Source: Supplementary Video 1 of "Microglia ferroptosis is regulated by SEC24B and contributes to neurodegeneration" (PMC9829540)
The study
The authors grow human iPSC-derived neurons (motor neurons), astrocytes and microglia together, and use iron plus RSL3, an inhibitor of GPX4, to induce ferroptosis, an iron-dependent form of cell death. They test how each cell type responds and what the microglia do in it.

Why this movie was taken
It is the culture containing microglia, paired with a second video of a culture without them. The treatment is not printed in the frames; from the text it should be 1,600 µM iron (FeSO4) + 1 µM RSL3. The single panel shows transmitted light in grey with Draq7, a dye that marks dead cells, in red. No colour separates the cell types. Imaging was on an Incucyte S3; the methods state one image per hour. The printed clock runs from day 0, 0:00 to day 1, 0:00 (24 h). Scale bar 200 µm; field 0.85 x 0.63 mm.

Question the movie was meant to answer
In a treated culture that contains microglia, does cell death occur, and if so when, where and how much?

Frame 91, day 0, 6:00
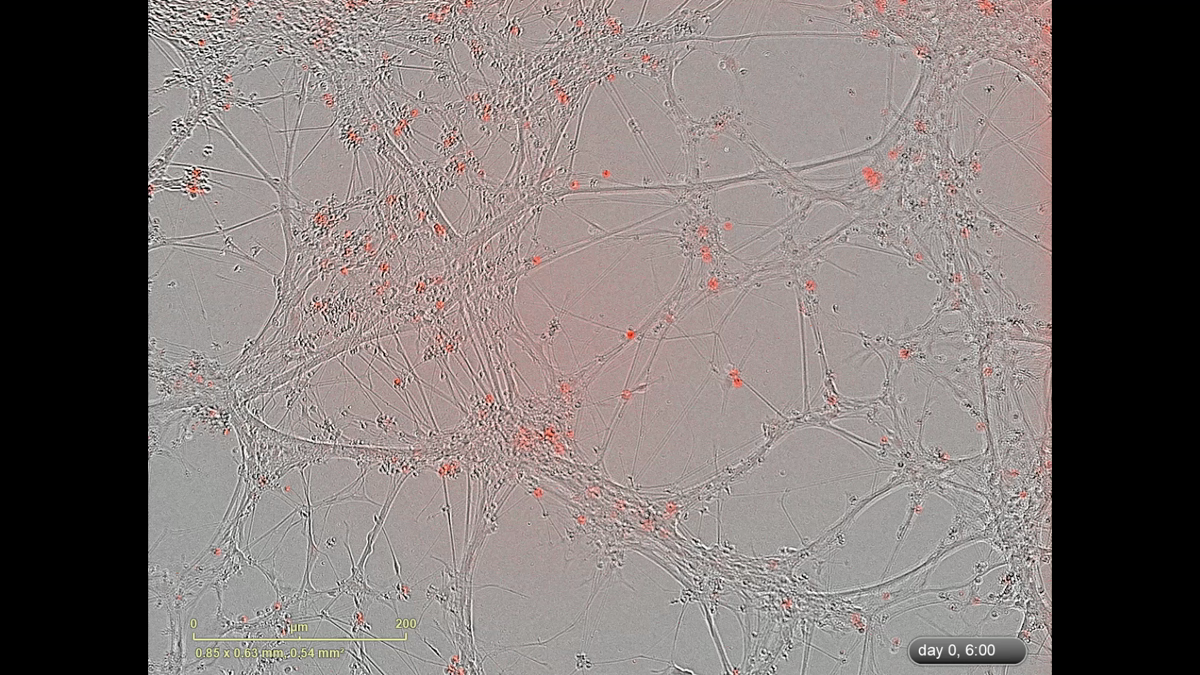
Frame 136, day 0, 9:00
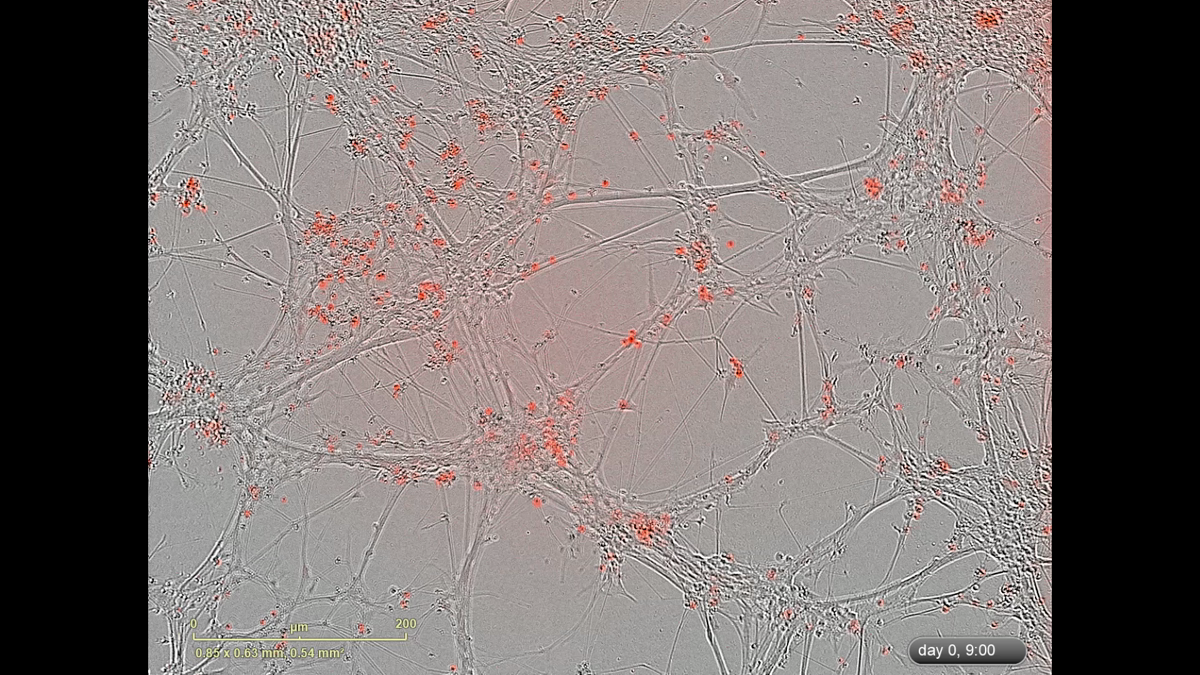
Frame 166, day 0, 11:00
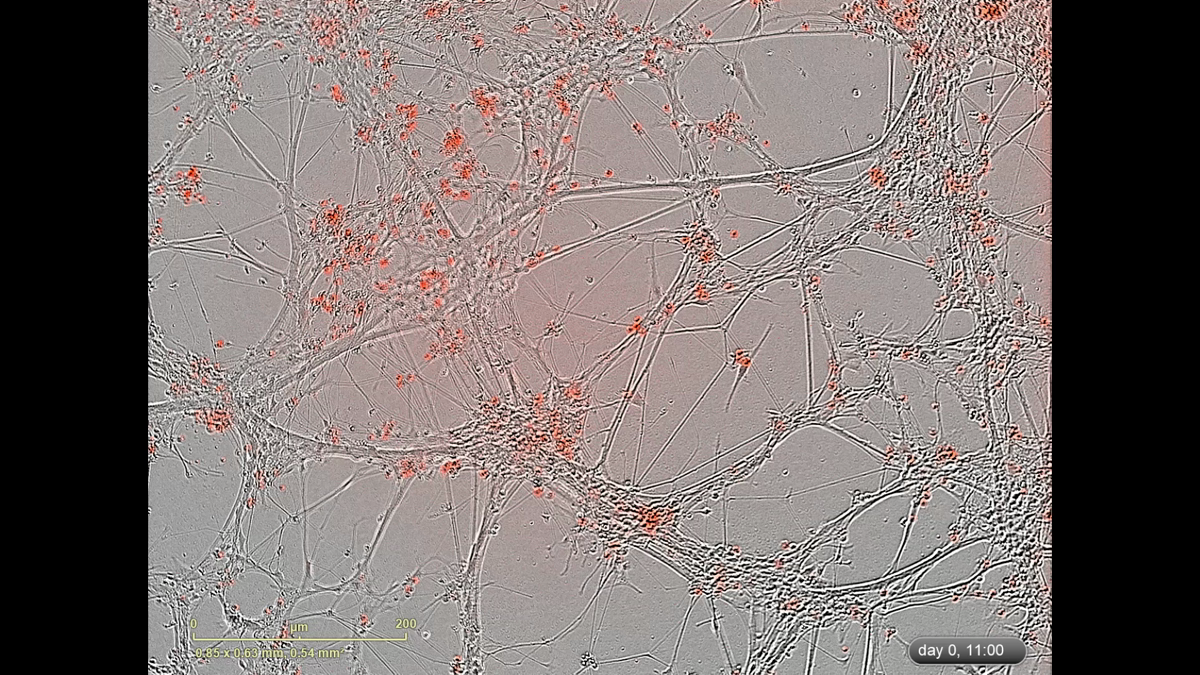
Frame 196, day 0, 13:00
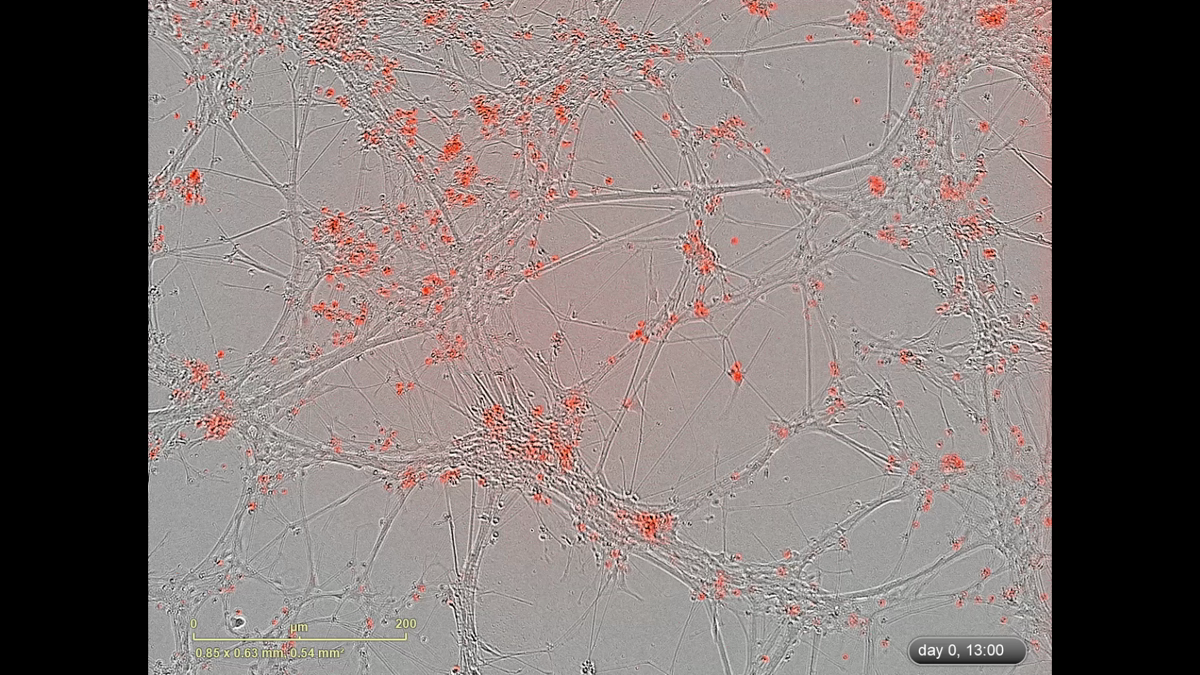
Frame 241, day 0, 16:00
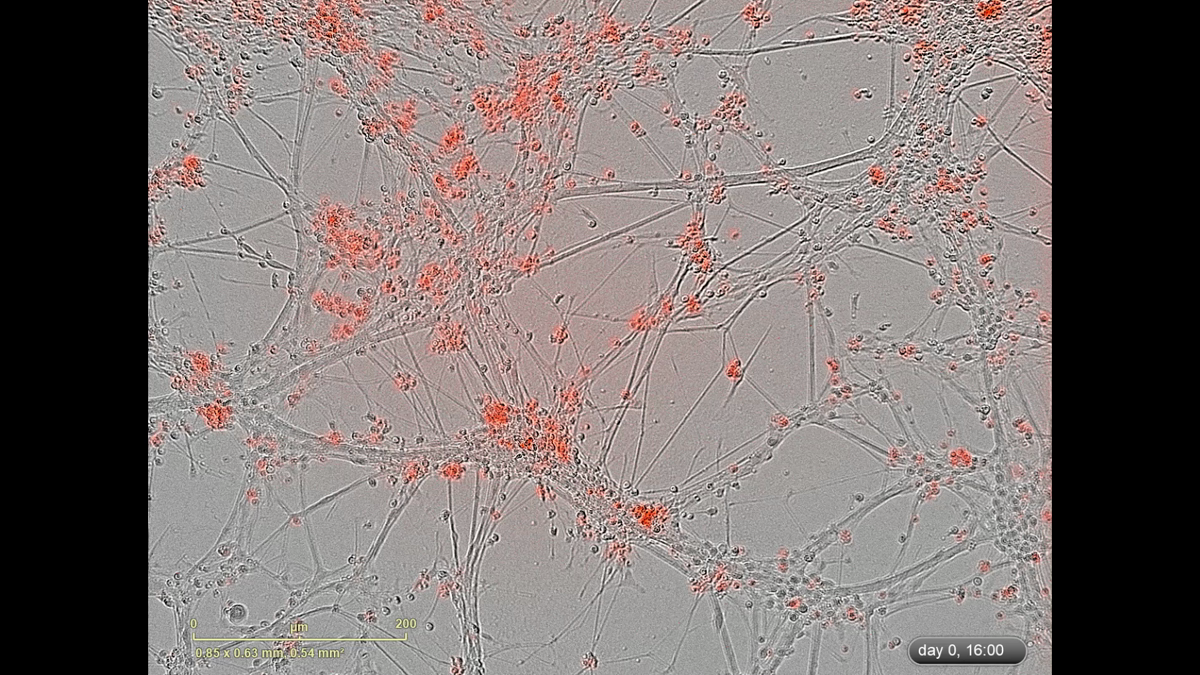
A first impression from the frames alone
Two similar isolated clusters die about 12 hours apart. Seen: both clusters are present at 0:00, look alike and lie less than about 0.2 mm apart. The right-hand one begins to stain by 4:00 and is bright by 5:00. The one above the central aggregate stays unstained through 15:00 and is stained at 16:00. Within each cluster, staining takes only an hour or two. Inference: fate seems set at the level of the cluster, with tight coupling inside it and little between clusters. That fits one first failure carrying its touching neighbours, or clusters that are uniform in cell type or clonal state. It also argues against a reagent gradient at this scale as the sole cause, and against the simple idea that all grape-like clusters are equally sensitive.

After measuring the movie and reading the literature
Cell clumps die gradually, not all at once
Two small cell clumps did fill with death dye many hours apart, but one filled stepwise, the other already held a dim dead part for about seven hours before its main step, and most clumps in the field fill over many hours, so the movie does not show that a clump dies as a unit.

The first reader saw two similar clusters die at about 4-5 h and 16 h, each within an hour or two, and proposed that fate is set for the cluster as a unit. The tests that would settle this, single-cell tracks, cell-type reporters and a controlled first death, cannot be run on hourly label-free images.

The contrast in timing is real. Hand-tracked, the right-hand cluster reaches half its final Draq7 signal at 5 h and the upper one at 18 h, about 170 µm away in the same images. Focus or display cannot produce that.

The details that carried the inference are largely wrong. The early cluster fills in steps, with one cell at 4 h, a second at 5 h and a third resolved at 8 h. The late cluster is not clear through 15 h: a dim part, about 10% of the final signal, is present from 9 h. First staining is 5 h apart, not 12. In the reader's favour, the late cluster's main step takes only 2-3 h.

Other groups mostly fill slowly. Of 26 isolated groups, 5 rise from 15 to 80% within 2 h after local re-registration and 4 with fixed windows; imperfect windows lengthen the rest. Three of three viewed by eye fill over hours. In one, a cell already red in the first image touches unstained neighbours until 6 h, and they stain at 7-9 h.

Near neighbours are nevertheless more alike than chance. Of 972 objects, 904 were timed; pairs 12-19 µm apart differ by 4.2 h against 5.7 h shuffled, and the excess is present in 9 of 9 settings. It fades by about 60 µm, which argues against a gradient. Contact, patches of one cell type and blur all remain possible causes.

The paper supplies an ordinary account: microglia stain by about 7 h and neurons around 20 h, while its whole-well curves rise gradually. Grape-like groups are common here and scarce without microglia, so both clusters may be microglial and asynchronous, or the late one may include neurons. That is inference.

Contact spread and waves of ferroptosis are published, and a review cautions that ordered death without a defined start may reflect prior susceptibility. The timing gap stands for these two clusters; the unit-fate reading is not supported.

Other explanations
1. Different cell types: early = microglia, late = neurons (about 35%, can be part of the best account). For: 4-8 h and 16-18 h straddle the published phases; similarity reaching 28-42 µm suits patches of one type. Against: similar look at 0:00, early dim stain in the late one. Untested: no marker.
2. Contagion between touching cells (about 20%). For: similarity strongest in the nearest pairs, 9 of 9 settings; fast main step in the late cluster; in one further group three touching cells stain at 7-9 h around a red cell. Against: that red cell touched unstained neighbours from about 1:00 to 6:00, though it was red in the first image and may not be ferroptotic; the late cluster's dim part preceded the rest by about 7 h. Untested: no controlled initiation.
3. Clonal or cluster-level fate (about 5%). For: 5 of 26 fast groups. Against: most fill over hours; no lineage information.
4. Display or focus artefact for the half-time gap (under 5%). Against: early peak 86 or more from 4 h while the late one is at most 36 through 15 h in the same images. Blur can still produce part of the near-pair similarity, and focus changes hourly.
5. Reagent gradient: not favoured; onset differences are flat beyond about 60 µm.

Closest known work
PMC9829540 (source, passages opened): nearest. Same culture and two death phases; does not time isolated clusters. What is left beyond it is only a modest near-neighbour similarity in one field.
PMC11947162 (passages opened): ferroptosis spreads across membrane contacts after optogenetic GPX4 loss; same short-range idea, but with controlled initiation, which this movie lacks.
PMC11639682 (passages opened): ferroptotic trigger waves in RPE cells over millimetres; no long-range order here.
PMC13503882 (passages opened): review; warns that ordered death without a defined origin may reflect prior susceptibility differences.
PMC13238601 (passages opened): similar iPSC tri-culture, iron + RSL3, microglial ferroptosis; no cluster timing in passages seen.
PMC10840184 (passages opened): RSL3 kills microglia in mixed glia while astrocytes appear unaffected.
PMC8007748 (abstract only): lipid peroxidation and death pass from ferroptotic to nearby cells.

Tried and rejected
Fixed windows around isolated groups gave 80% at 18 h for the early cluster, 8 h by hand. Local re-registration improved this to 11 h but did not cure it, so group rises are upper estimates and hand-tracked values are used for the two clusters. My first draft gave 969 timed objects; the histogram and a check give 904 of 972. Single-hour peaks in the onset histogram were not read as waves because focus changes hourly. Comparing cluster times in Video 2 was dropped: too little stain and no matching clusters. A within- versus between-cluster variance test on true single-cell tracks could not be run: cells touch, move and blur at hourly sampling.

